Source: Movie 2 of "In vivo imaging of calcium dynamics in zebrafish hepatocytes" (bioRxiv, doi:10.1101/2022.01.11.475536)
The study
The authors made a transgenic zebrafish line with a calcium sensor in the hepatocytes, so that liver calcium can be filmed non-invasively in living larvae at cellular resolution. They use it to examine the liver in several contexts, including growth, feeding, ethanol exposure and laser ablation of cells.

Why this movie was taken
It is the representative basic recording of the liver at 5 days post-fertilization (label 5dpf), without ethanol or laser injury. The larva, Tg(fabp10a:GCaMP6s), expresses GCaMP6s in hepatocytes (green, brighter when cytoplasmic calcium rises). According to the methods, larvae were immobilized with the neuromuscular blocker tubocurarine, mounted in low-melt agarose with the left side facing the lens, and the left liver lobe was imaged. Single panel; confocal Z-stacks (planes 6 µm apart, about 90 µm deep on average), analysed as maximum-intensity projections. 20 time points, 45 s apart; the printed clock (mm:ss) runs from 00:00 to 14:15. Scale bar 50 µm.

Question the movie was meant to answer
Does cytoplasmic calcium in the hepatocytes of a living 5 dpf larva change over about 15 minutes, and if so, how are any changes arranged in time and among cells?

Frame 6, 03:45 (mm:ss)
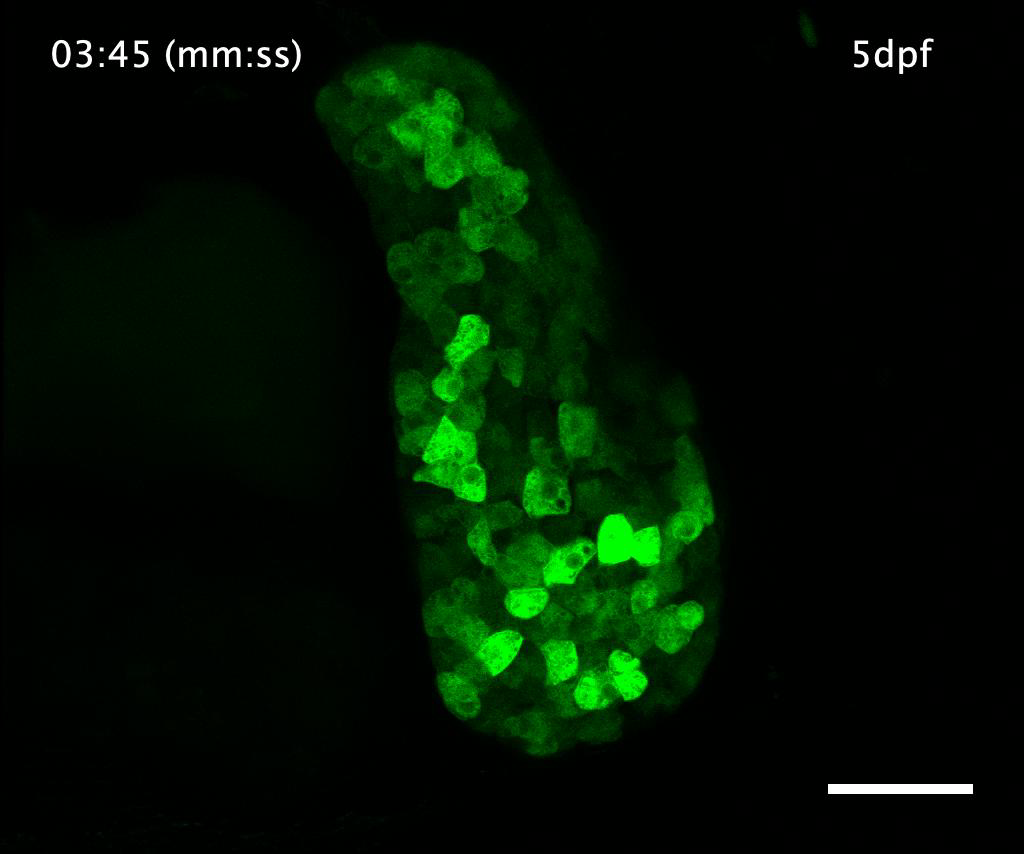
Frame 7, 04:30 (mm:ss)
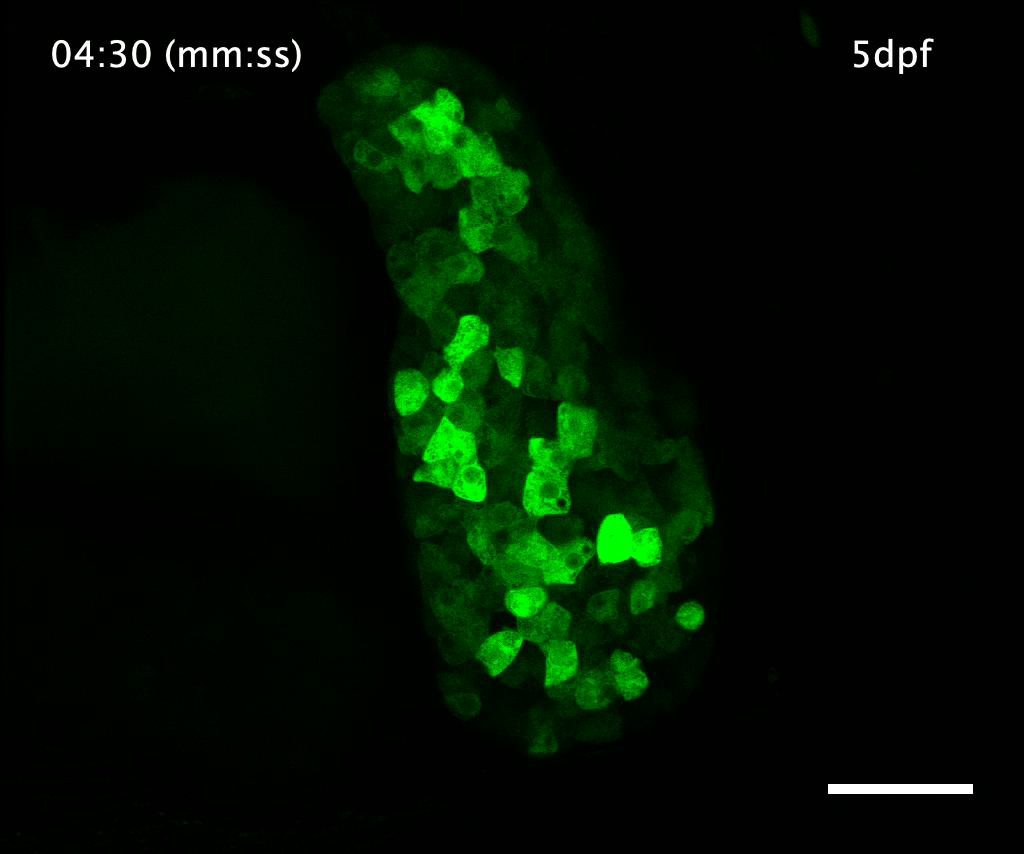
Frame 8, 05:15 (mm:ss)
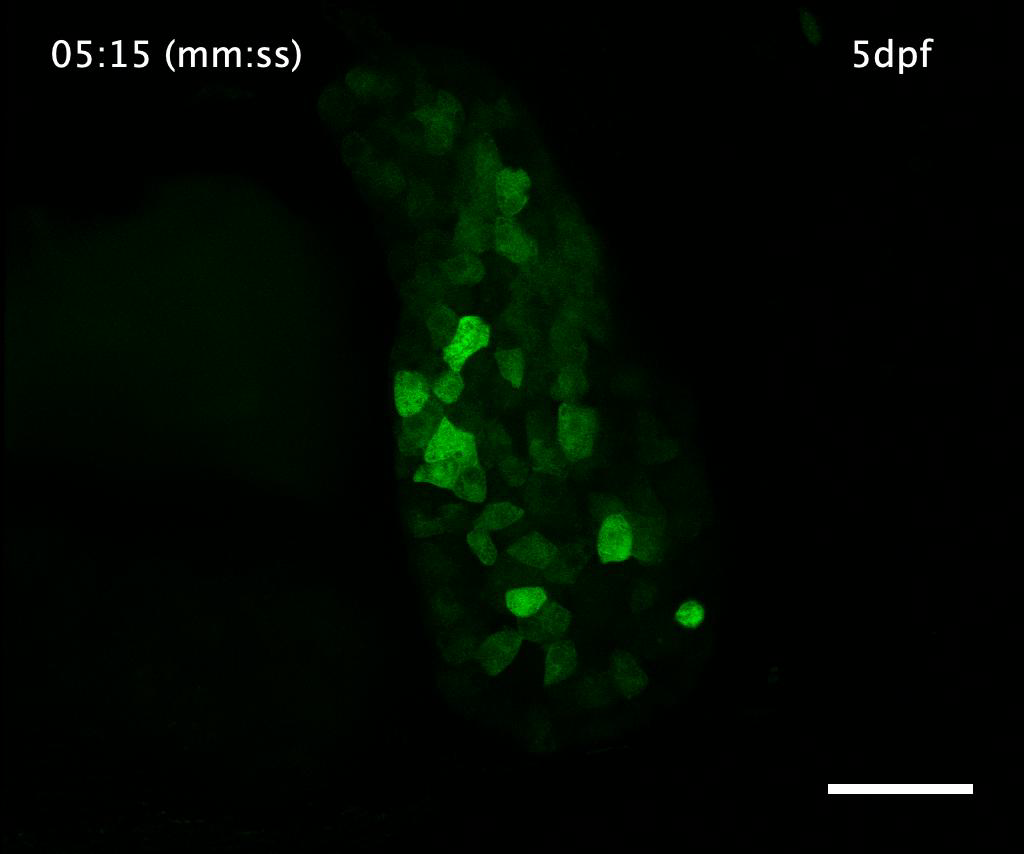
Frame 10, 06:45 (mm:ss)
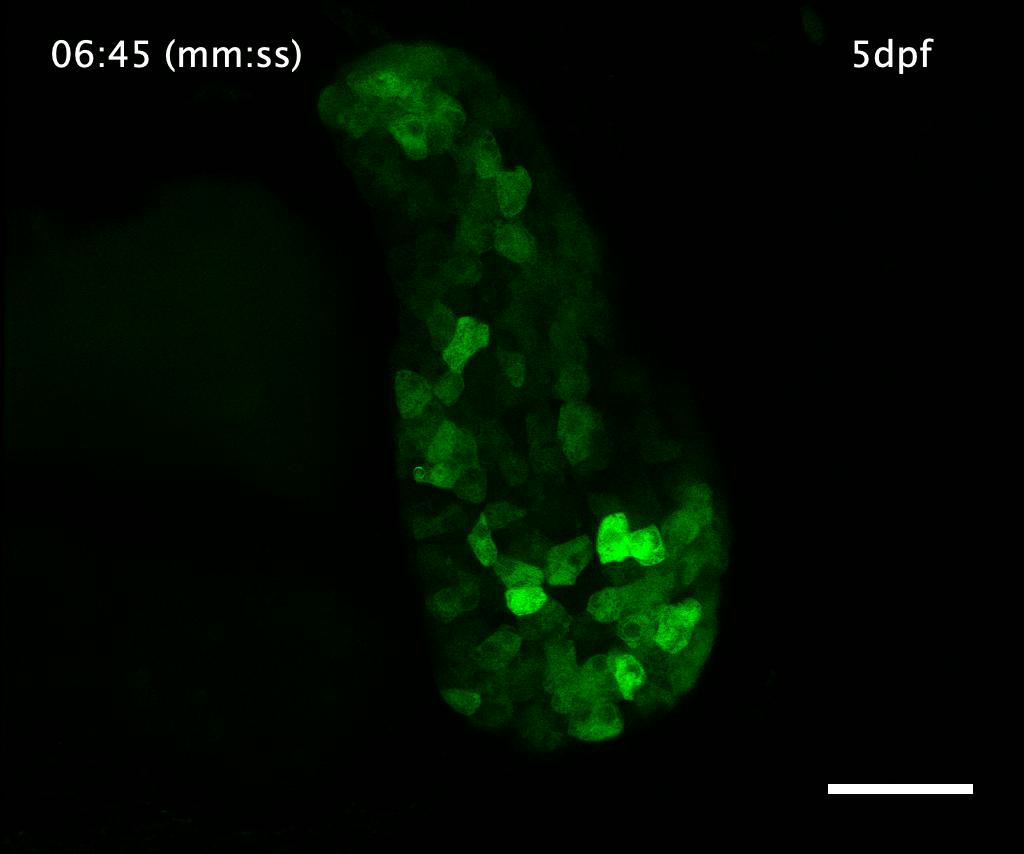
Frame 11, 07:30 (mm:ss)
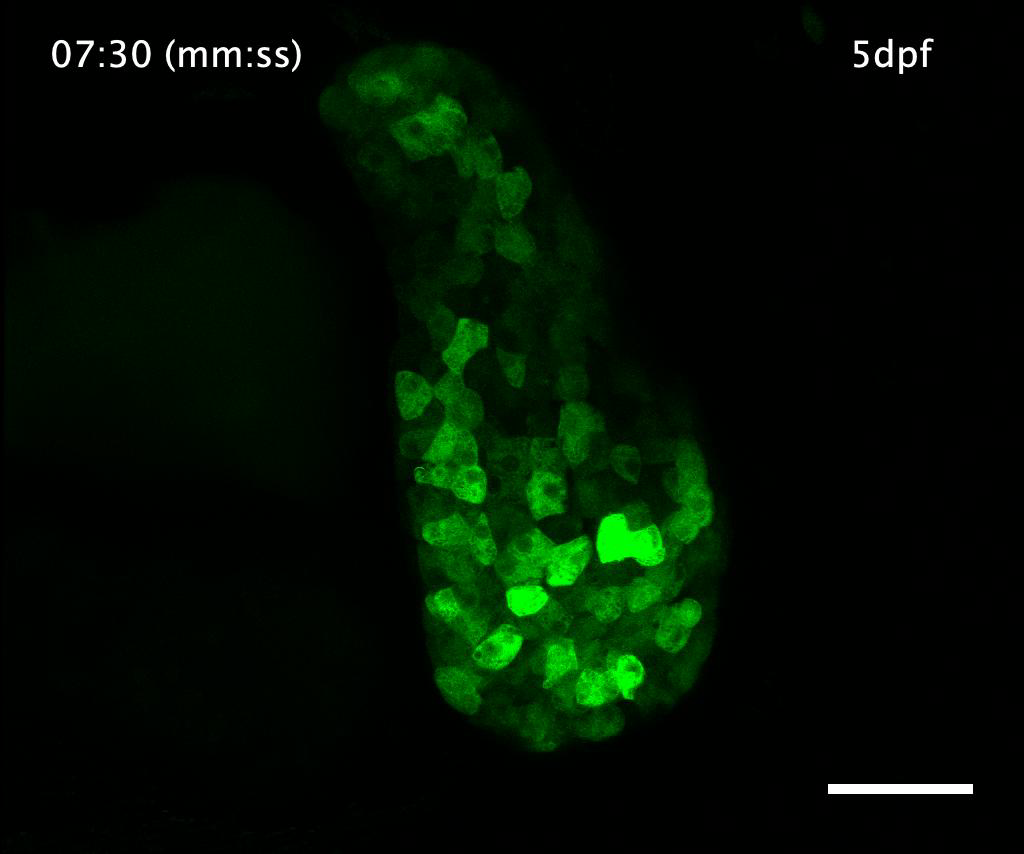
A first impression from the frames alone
Hepatocytes join an episode over several frames but leave it nearly together, whenever they started. Seen: recruitment spans about three to four frames (03:00-04:30; 06:45-09:00), whereas most decline falls in one frame (05:15) or two (09:45-10:30). A small middle cell recruited only at 04:30 falls at 05:15 along with cells active for several minutes. Inference: if duration were purely cell-autonomous, late starters should outlast early ones. A shared stop, meaning a cue withdrawn or an active inhibitory signal, explains this better. Exceptions limit the claim: some tip cells fade at 04:30, and the round margin cell stays bright.

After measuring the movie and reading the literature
Liver calcium episodes lack one tight shared ending
In one living zebrafish liver, cells did not switch off their calcium signal more closely together than they switched it on, and in the first of two episodes early starters also stopped early; only in the second was return to baseline unrelated to starting time, so a common stop signal is not shown.

The test the claim needs, whether hepatocytes stop closer together than they start, came out against it. In episode 1 onset and offset SDs are 23 and 24 s (80 cells), in episode 2 26 and 37 s (92 cells). The first reader's own refuting condition is met in 2 of 2 episodes, and neither of two other synchronized panels shows a tighter offset.

The episodes themselves are real. Gut background is steady and nothing drifts, and in episode 1 mean brightness drops from 74 to 22 in one frame. The late cells noticed also exist: 8 of 9 cells rising at 04:30 fall at 05:15. But 16 of 23 cells rising at 03:00 had already had their steepest fall by 04:30. Early starters in episode 1 therefore mostly stop early (slope 0.83).

One part survives. In episode 2, time of return near baseline is unrelated to time of start (slope 0.00, 95% -0.21 to 0.20), unlike simulated autonomous durations, and 71 of 92 cells fall into the last two frames. Removing 9 double-peaked cells changes nothing. The same uncoupling occurs in the fed and tubocurarine panels, with a wide interval for the fed one, and vanishes at a 75% threshold. A simulated sharp stop predicts a narrower offset spread than seen.

My reading is staggered recruitment and staggered decline with repeatable cell or regional timing (rho 0.76 for start, 0.71 for stop, 77 cells), and a broad common loss of drive late in episode 2. In episode 1 the ventral tip leads both rise and fall, but in episode 2 the upper lobe starts equally early and offsets have no clear order, so a single tip wave does not describe both. Two indices proved unspecific: the asynchronous ethanol panel also shows shorter durations in late starters and an offset/onset ratio of 0.79.

The cause is untested. Hormone withdrawal, coupling and inhibition cannot be separated here, and spikes faster than 45 s would be invisible. A reference protein and 1-2 s imaging in more larvae are needed.

The source paper plots these cells in Fig. 1B,C and calls them synchronized waves, without analysing stopping; Figs 2, 3 and S1 do not add it. Hepatocyte waves with synchronized and asynchronous spikes are known in perfused mouse liver (PMC6180170). What remains new is a small, threshold-dependent timing relation.

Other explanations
1. One shared stop ending all cells, by cue withdrawal or inhibition. For: 56 of 92 cells fall into one frame in episode 2; 8 of 9 late starters fall with the rest in episode 1. Against: equal or larger offset spread in 2 of 2 episodes, first-in-first-out in episode 1, repeatable offset order. About 15%; nothing distinguishes active inhibition.
2. Cell-autonomous duration. For: episode 1 half-maximum slope 0.83 (0.68-0.97), within the autonomous simulation 0.83-1.15; duration is partly repeatable (rho 0.49). Against: episode 2 slope 0.36 and 0.00, episode 1 0.71 at 25%. About 12%.
3. Undersampled bursts, apparent end = last sampled spike. For: 45 s interval; regional mean in Movie 1 goes 85, 118, 87, 115, 70. Among 9 double-peaked cells in episode 2 near-baseline offset SD is only 3 s, n too small to interpret. Against: only 4 of 80 and 9 of 92 cells are double-peaked and removing them changes nothing; spikes faster than the frame rate remain untestable. About 20%.
4. Focus, laser, bleaching or display change. Against: steady gut background, no drift, recovery, a margin cell bright at 05:15. Under 3%; no calcium-insensitive reference protein was filmed.

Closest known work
Nearest: PMC6180170 (Verma 2018; opened, passages). Vasopressin-stimulated perfused mouse liver at 4 s: synchronized hepatocyte spikes and waves with asynchronous spiking superimposed, gap-junction IP3 exchange modelled. Same: hepatocytes, staggered and spatially ordered activity. Differs: applied hormone, adult, ex vivo; passages read do not compare onset and offset. Left as new here: only the measured onset-offset relation in an unstimulated larva, including its near-baseline uncoupling in one of two episodes.
PMC11696257 (opened, passages): periodic AKH release drives global calcium waves, period about 400 s, in Drosophila fat body without gap junctions. A possible model for a rising and falling cue; different tissue, and the passages read do not test shared offset.
PMC5317010 and PMC9506623 (abstract openings only): collective calcium in wing disc and islets.

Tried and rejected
Artefacts. Thresholds 25/50/75%, common or separate baselines, unsaturated, bright and ventral subsets. Bright cells in episode 2 (n=24) have slope 0.00 and duration-onset rho -0.78, but SDs 25/25 s. Negative duration-onset correlation dropped as evidence: ethanol gives -0.62 to -0.65 as well. SD ratio below 1 dropped as specific evidence for the same reason. Double-peak exclusion. Simulated positive controls. First script failed. Searches of open titles and abstracts found no direct match.

